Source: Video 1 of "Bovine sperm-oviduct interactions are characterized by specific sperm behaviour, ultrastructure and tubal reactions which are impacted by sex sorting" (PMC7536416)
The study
The authors put frozen-thawed bull sperm, either conventional (unsorted) or sex-sorted, onto pieces of oviduct taken from cows after slaughter, and film them live to study how sperm and the oviduct lining interact and whether the stress of sorting matters.

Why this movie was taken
It is the basic view of conventional sperm with the oviduct; a companion movie shows sex-sorted sperm. A piece of ampulla from a cow in diestrus was opened, pinned out and incubated with about 1 million sperm in HEPES buffer at 37 °C. The view is from above onto the inner surface, which carries ciliated cells. Unstained, greyscale light microscopy, 40× water-immersion objective; no fluorescent marker, single panel. The printed clock (h:mm:ss) runs from 0 to about 15 s. The paper filmed at 0, 15, 30 and 45 min; which of these this is, is not stated. No scale bar in the frames.

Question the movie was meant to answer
Where are conventional sperm on the inner surface of the ampulla, and how do their heads and tails behave there?

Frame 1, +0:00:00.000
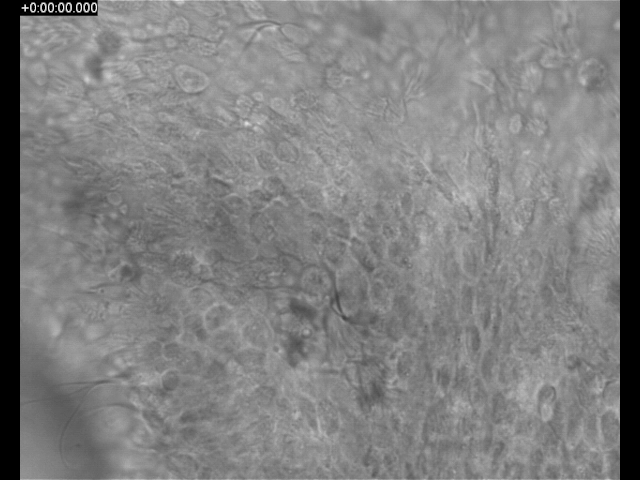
The inner lining of the ampulla is a mosaic of ciliated cells, whose beating cilia move fluid and the egg complex, and secretory cells, which condition that fluid. Bull sperm swim with a flagellum powered by dynein motors along its axoneme. In cattle, other work shows sperm binding by the head to ciliated cells, through surface proteins and glycans, while the tail stays free; this is best known in the isthmus, where it forms a reservoir. Here conventional frozen-thawed sperm meet diestrus ampulla, so the test is whether they hold on there, where, and whether their tails still beat.

At the start, the epithelium keeps its close-packed cell outlines, with brush-like ciliary tufts standing up in places, and refractive contrast alone reveals them. A few sperm lie against it. Near the middle, dark, curved flagella converge beside rounded cells, next to what is probably a blurred, flattened head. Another sperm lies farther up the surface, an oval head with its tail trailing away, and long, thin filaments, most likely tails, extend past the tissue edge. The paired strands could be two tails or one tail caught in motion. A single frame cannot establish attachment, tail beating or ciliary beating; heads staying put while tails move would support binding.

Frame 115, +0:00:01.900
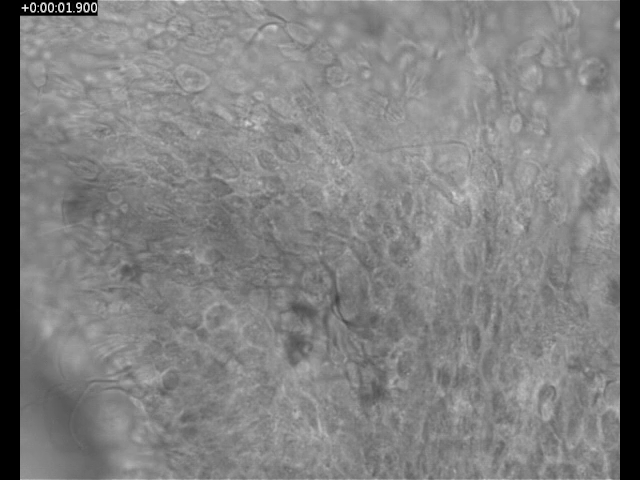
At least one sperm is now behaving as if tethered by its head with its motor running. Near the top of the field its oval head stays against the same epithelial cells for 1.9 s. Two strands leave the same end of that head: the outer one takes a new angle almost every 0.03 s, sweeping about 30 degrees, while the inner, curved one hardly moves. The outer strand is probably the beating tail; the inner one could be a second, idle tail or a fold beside it. A free swimmer would have moved on, so head binding is likely, although a head trapped among cilia or mucus would look similar. Dynein-driven sliding of axonemal microtubules probably produces the bends, so ATP supply survived freezing and thawing here. Fluid moves over the lining too: in the first 0.06 s two dark bodies are carried past, while the resolved heads stay.

The central strand, beside the large cell, is also strongly active. It switches between kinked and straighter about 11 times a second, or faster if the frame rate hides more, and the blurred oval at its end turns with it. That suits a sperm head rocked by its own flagellum; the finer strands below look more like cilia.

Farther down from the topmost sperm, a long flagellum fades in and out of focus and is strongly hooked when clear. At the tissue edge, long tails alternate between straight, crossing lines and a broad arch over the lumen. The surrounding cells barely move, so tissue drift cannot explain these motions.

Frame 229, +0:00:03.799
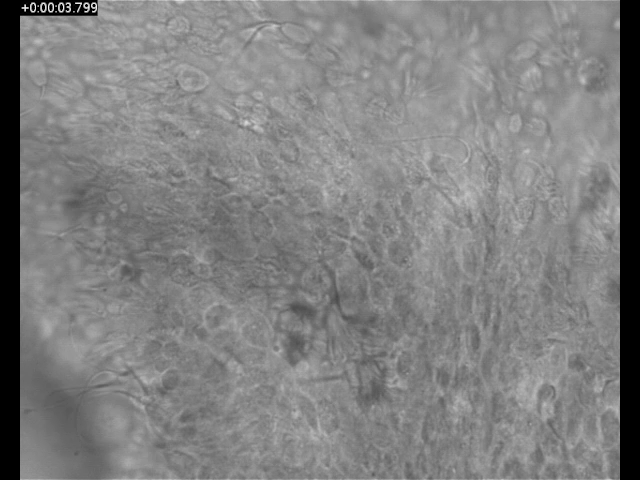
The tethered state persists: the topmost sperm has now held its head against the same cells for 3.8 s while its outer strand keeps swinging. The inner strand stays beside it almost unmoved, so the fork is two separate structures, not one tail blurred by its beat. A dark body drifts close by this head at about 2.8 to 3.0 s without shifting it. A brief collision is now less likely, though trapping still is not excluded.

The long flagellum farther down beats differently. Its hook bends to the same side whenever it is clear, while the straighter stretch fades in and out of focus, so it moves partly in depth. Such asymmetry can come from high flagellar calcium, as in hyperactivation, but thawing damage or a constrained tail could also produce it. Neither end is clearly resolved.

Just above it, a fan of fine strands opens and narrows on a fixed base, probably a ciliated cell still beating. The central strand keeps its rapid kinking with the oval turning at its end, which favours a sperm. At the tissue edge, several filaments sweep and cross without leaving, and the broad arch over the lumen recurs, consistent with neighbouring tethered sperm.

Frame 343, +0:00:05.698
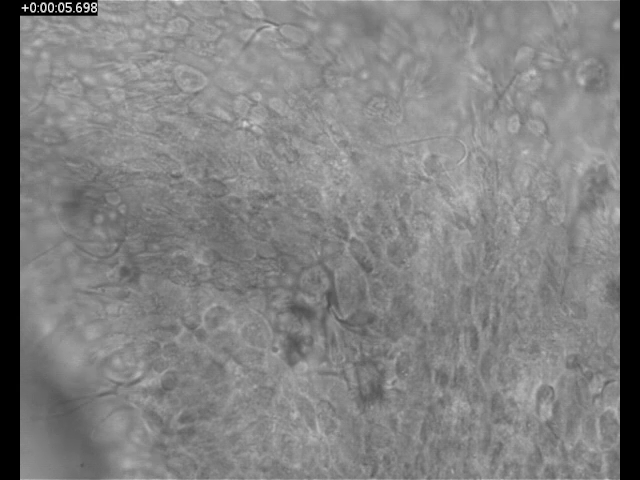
Tethering now looks like a shared state along this surface rather than one sperm's behaviour. At the tissue edge, flagella swing between broad arcs and straight, crossing lines, yet keep returning to the same small area beside the same rounded cells. One of them changes its habit: its broad arch over the lumen, frequent until now, sweeps widely and then drops out at about 5.3 s, leaving mainly straight, crossing tails. The cell may have pivoted on its contact or altered its beat; no head is seen to leave. A little farther up that edge, a filament flashes briefly around one spot. Heads held on the epithelium by motile sperm would explain this, though most heads here are unresolved.

The topmost sperm still keeps its head in place. The hooked flagellum looks straighter or drops out of focus about five times a second and each time returns bent to the same side, so it is not locked in a rigid bend; its asymmetric beat persists, with calcium still only a guess.

The central strand is one of the most regular movers here, still kinking and straightening about 11 times a second with the oval turning beside it. Such a steady rhythm needs a running motor, so weak motility or inert, matted cilia do not fit. No sperm is clearly seen to detach.

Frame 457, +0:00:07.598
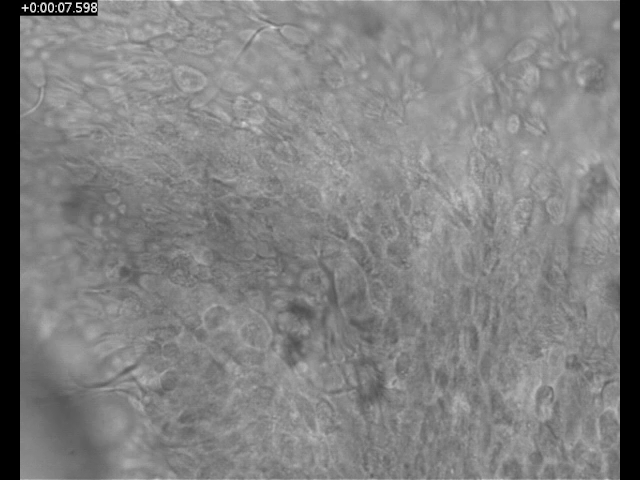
A third sperm shows what a flexible tether looks like: its head stays beside the rounded cells at the upper surface but rocks, turning between a short and a long oval outline, while its tail swings between pointing down toward the tissue and trailing out almost straight. A contact point that allows pivoting, probably head to cilia, would let flagellar thrust turn the cell without moving it away, though entrapment still fits.

The hooked flagellum is probably a different cell. It is clear at moments when the rocking sperm's tail points down and at others when that tail trails out straight along another line, and the two are never seen to join.

The topmost sperm keeps its head in place and its outer strand beating. At the tissue edge the tails still start from the same sites, but they now mostly run straight out, and one begins to curl the opposite way, back over the epithelium. This fits a held cell whose direction of beat has turned, rather than one that has gone.

The central strand continues its rapid kinking without pause. A small dark body drifts over the surface at about 7.4 s, roughly one sperm-head length in 0.07 s, while the held sperm stay; other work on bovine ampulla finds particle transport near 130 µm/s (PMC4832340).

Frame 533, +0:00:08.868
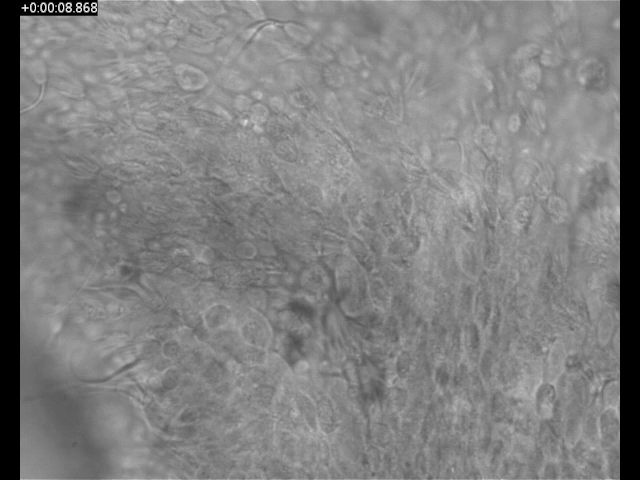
Beating and holding continue together: flagella at the tissue edge pass through crossed, blurred and smoothly arched shapes within 1.3 s, yet return to the same rounded cells. One tail now repeatedly curls back over the epithelium while others run straight out, so at least two beat here. Their shape changes from one view to the next, so dynein is driving repeated bends. Just up that edge, a short dark filament shows briefly, probably one tail sweeping through focus.

A sperm at the far side of the upper surface gives the clearest view of a head and its own tail. Its oval head stays put with a curved tail trailing from it, and about every 0.17 s the head narrows while the tail turns darker and straighter, then both recover. Head and tail changing together suggests that the beat rolls or tilts a head held at a compliant contact.

The rocking sperm's outline sharpens and blurs as the hook comes and goes on its own line, again consistent with two cells. The central strand still kinks and straightens about 11 times a second with its oval turning in step, which favours a single held sperm; the fine strands fanning below it could be cilia.

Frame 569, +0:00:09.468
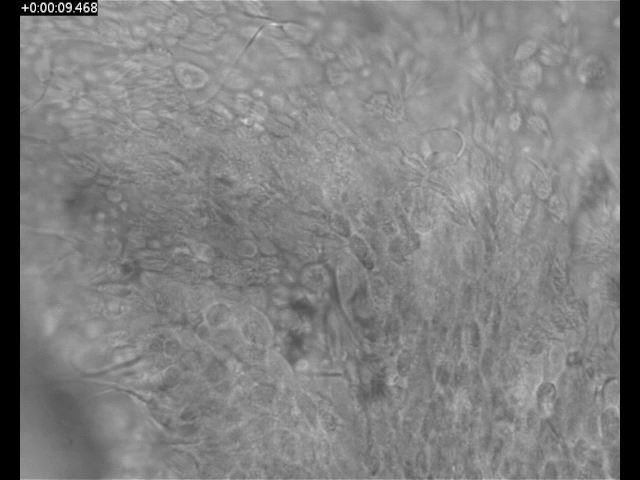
The central strand looks like a tethered sperm at work. A blurred oval, probably its flattened head, lies beyond the end of the strand when it kinks; when the strand straightens, the oval tilts up against the same large cell. The switch happens about 11 times a second, and neither state lasts more than about 0.07 s here. A head rocked by its own tail would do this. The finer strands fanning below could still be cilia.

Just below, a dark filament swings from curved to straight to sharply bent and back to straight around a nearly fixed end, so a second flagellum probably beats here, its head unresolved.

The hooked flagellum disappears and returns, then closes into a deep loop on the same side, as it has repeatedly done before. Such a deep, one-sided bend fits a hyperactivated-like beat, without proving it; in cattle, freezing and thawing can itself induce such beating (PMC11340796).

The sperm at the far side continues its quick head-and-tail changes in place. No sperm is seen to detach.

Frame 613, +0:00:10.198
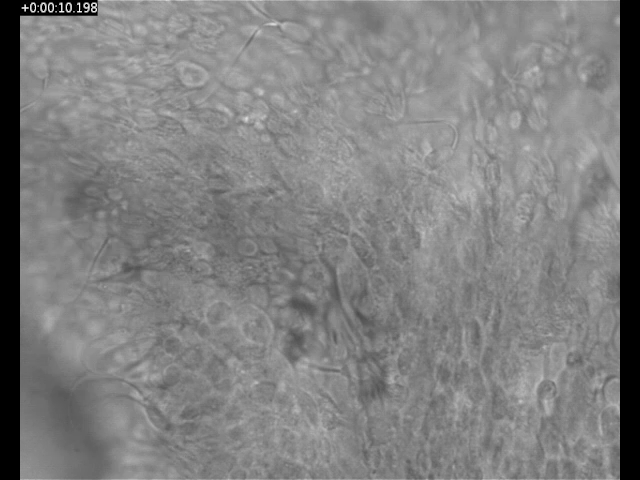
The tissue-edge tails now give the best evidence of neighbouring sperm beating out of step while held. At one moment one tail curls back over the epithelium, another runs straight out past the edge and a third crosses the rounded cells, and each changes shape without the others following. At the end of the interval one forms a broad arch curving down over the lumen while the curled one bends the opposite way, so at least two, probably three, tails are based here. The arches run back to thicker dark stretches against the epithelium, possibly midpieces or heads. Both ends of the interval find these tails based beside the same cells.

Farther up the edge, a filament flashes as a short rod, fades and returns, consistent with one tail beating through depth.

The hooked flagellum shows again while the rocking sperm's tail lies along a different line, and it bends to its usual side.

The central strand keeps its fast, regular kinking, and the topmost head stays put while its outer strand swings. Binding remains likelier than a passing collision, but entrapment is not excluded.

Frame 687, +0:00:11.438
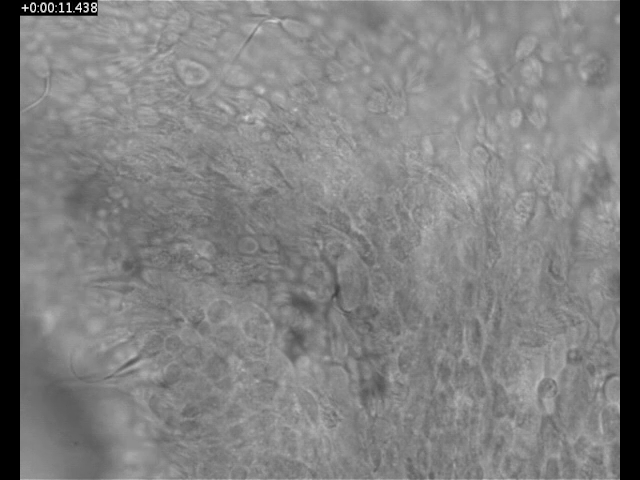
Different parts of the lining hold motile cells at once, and the clearest sign is that the same bends keep re-forming at the same places. Beside the large central cell, the dark strand kinks and straightens about 11 times a second, each state lasting less than 0.1 s, and always at the same point. A flagellum held near its base and driven by a steady dynein beat would do this. Just below, the second filament tilts through several angles and then fades, probably leaving the focal plane.

The hooked flagellum and the rocking sperm's tail are again visible separately. The hook opens almost straight, fades and re-forms several times, so its deep bend is part of an active cycle.

The topmost sperm keeps its head in place while its outer strand swings through about 25 degrees and changes angle from one view to the next; the inner strand keeps its curve. The lining itself has been sliding slowly since about 9 s, by roughly a sixth of a sperm head, and this head travels with its neighbouring cells. That is what attachment, or firm trapping, predicts. Tissue-edge tails still swing from the same cells, and no detachment is seen.

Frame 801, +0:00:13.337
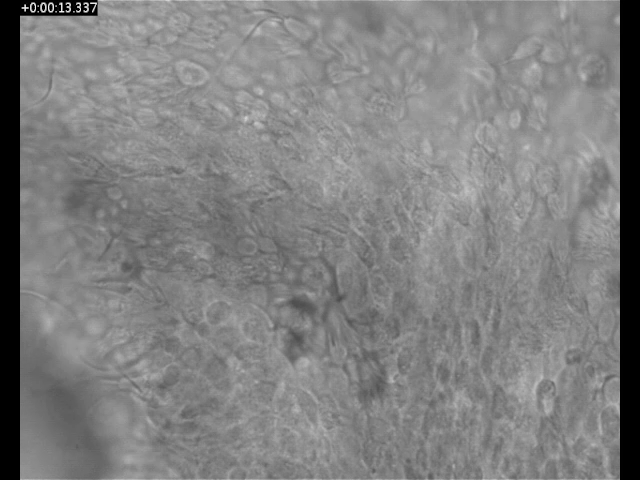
The held sperm at the tissue edge now separate more clearly into neighbours with their own anchorage. One pair of dark strands repeatedly thickens, straightens and spreads beside the rounded cells, one of them curling back over the epithelium, while another tail arches the opposite way from a base slightly farther along. They more likely have adjacent contact points, so each flagellum can beat independently.

The hooked flagellum re-forms its bend on the same side several times, then drops out of view. That persistence favours a built-in beat asymmetry or a constrained tail over a passing bend. The rocking sperm's head turns between a slender and a broad outline while staying in its small area, again consistent with a pivoting tether.

The central strand never rests: it goes on kinking and straightening about 11 times a second, with no hold longer than about 0.13 s, so its motor shows no fatigue. The lining's slow slide stops at about 12 s and turns back, and the topmost head goes back with it. No sperm visibly detaches.

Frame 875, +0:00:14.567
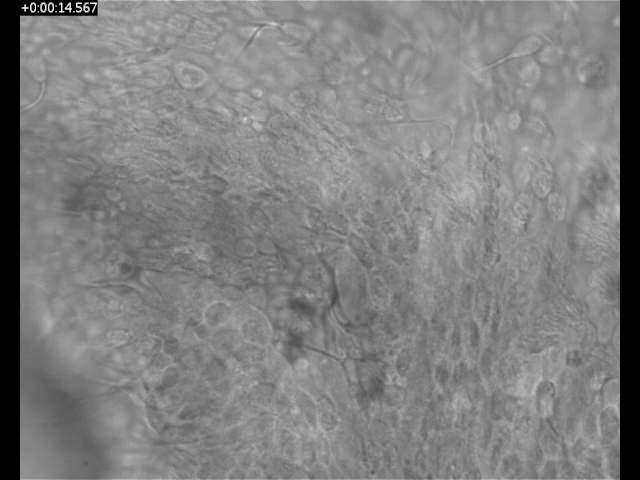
The central strand behaves like a held sperm whose head is turned by its own tail. When the strand kinks, a blurred oval lies beyond its end; when it straightens, the oval tilts up against the large cell. This coupled switch runs about 11 times a second throughout the 1.2 s. The oval end moves while the stretch along the large cell stays still, so this sperm may be held near its neck or tail rather than by the front of its head; the contact itself is not resolved. The finer strands below could still be cilia. The filament beneath swings back and forth about its end nearest those strands, so that end is probably the anchored one.

The hooked flagellum returns with its usual bend while the rocking sperm's slender head and straight tail are clearly visible apart from it, so they are two cells. Edge tails still change curvature beside the same cells.

Over 14.6 s, the resolved heads stay on the ampullary lining, some rocking, and several tails keep beating, with no detachment seen. Head binding with free flagella is the likeliest reading. Other work finds bull sperm bound to cilia by the head in healthy oviducts, but lying flat with head and tail stuck in mucus in inflamed ones (PMC6659645); freely beating tails fit the first better. These views still cannot show molecular adhesion directly.

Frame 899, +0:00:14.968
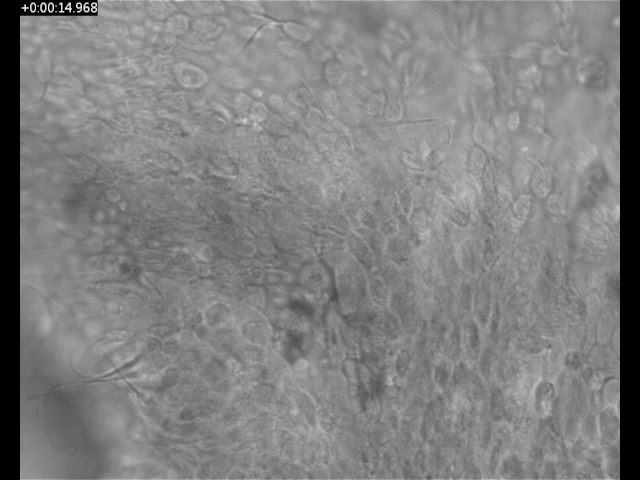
Within 0.4 s the held sperm run through whole bending cycles, so their tails are still powered while they stay anchored. The hooked flagellum goes from hook to nearly straight, fades, curls into a deep loop and returns to a hook, all on its usual side. That speed and repetition favour an active asymmetric beat, hyperactivated-like at most, since calcium is not measured.

The central strand straightens at least three times, fully or partly, in keeping with its steady rhythm of about 11 per second, and the blurred oval tilts each time, which again suggests a head turned by its own tail. The filament below swings on different timing, so its motion is probably independent.

At the tissue edge, long crossed strands reach past the epithelium and one tail curls back over it, still based beside the same cells. The topmost head holds still while its outer strand swings against the steady inner one.

No sperm visibly detaches, but 15 s cannot show how long binding lasts or what molecules hold it.

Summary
Bull sperm swim with dynein-driven flagella. In the oviduct, other work shows that their heads can bind ciliated cells while their tails stay free, and frozen-thawed bull sperm attach to ciliated cells of ampulla explants (PMC4832340). Here, several conventional sperm behave as if held on the ampullary lining for the whole 15 s. The topmost sperm keeps its head against the same cells from 0 to 14.97 s, even as the lining slides slowly after 9 s and dark bodies drift past; one strand from it swings through about 30 degrees beside another that hardly moves. Two other heads, the rocking one and one at the far side of the upper surface, turn in place as their tails beat. The central strand, probably a sperm, kinks and straightens about 11 times a second throughout, with a blurred oval tilting in step. At the tissue edge, at least two, probably three, tails beat from bases beside the same cells; one often arches over the lumen until about 5.3 s, and later a tail mostly curls the opposite way. The hooked flagellum always bends to one side. Thus several thawed cells still have powered axonemes. No sperm visibly detaches, though trapping by cilia or mucus could also hold them.

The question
The movie answers this partly. Conventional sperm lie against the ampullary epithelium at scattered sites: on the upper surface, probably beside the large central cell, and clustered at the tissue edge. The resolved heads stay in place, either still (the topmost) or rocking, while the tails beat freely for as long as they are in focus; no sperm is convincingly immotile, although one strand at the topmost head could be an idle tail. The topmost sperm at 0, 5.7, 9.5, 11.4 and 14.97 s shows the holding best, and the far-side and rocking sperm show the turning heads. Head attachment with free tails is the likeliest reading, and it resembles healthy oviducts rather than inflamed ones, where head and tail stick in mucus (PMC6659645). Many heads are unresolved, so the movie does not establish whether every contact is with a ciliated cell, what molecules hold it or how long it lasts.

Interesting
1. The hooked flagellum repeatedly bends to the same side (5.7, 9.5 and 14.97 s). This could be a hyperactivated-like beat that helps sperm pull free, or one induced by freezing and thawing (PMC11340796), or a constrained tail. The one-sidedness is fairly certain, its cause is not. Calcium imaging with high-speed tail tracing, with and without a CatSper blocker, could test it.

2. Some heads turn under their own tails: one rocks near 7.6 s, one at the far side narrows and widens about every 0.17 s near 8 to 9 s, and the central oval tilts about 11 times a second. A compliant link, perhaps through cilia, could absorb thrust; the central cell may instead be held near its neck or tail. I am fairly sure of the rhythms, except that the frame rate could hide a faster beat, and less sure of the contacts. Labelled heads and cilia, or gentle flow with binding glycans blocked, could separate adhesion from trapping.

3. Neighbouring sperm keep their own rhythm: motion at the tissue edge repeats at about 9 per second and in the central cell at about 11 (or faster, if the frame rate hides it), and one edge tail changes its direction of arching near 5.3 s without visibly leaving. Clustering at the edge could reflect sticky cells, local flow or merely better visibility there. Confidence is low to moderate. Mapping many sperm against ciliated-cell markers, and tracking beat phase at a higher frame rate, would test this.

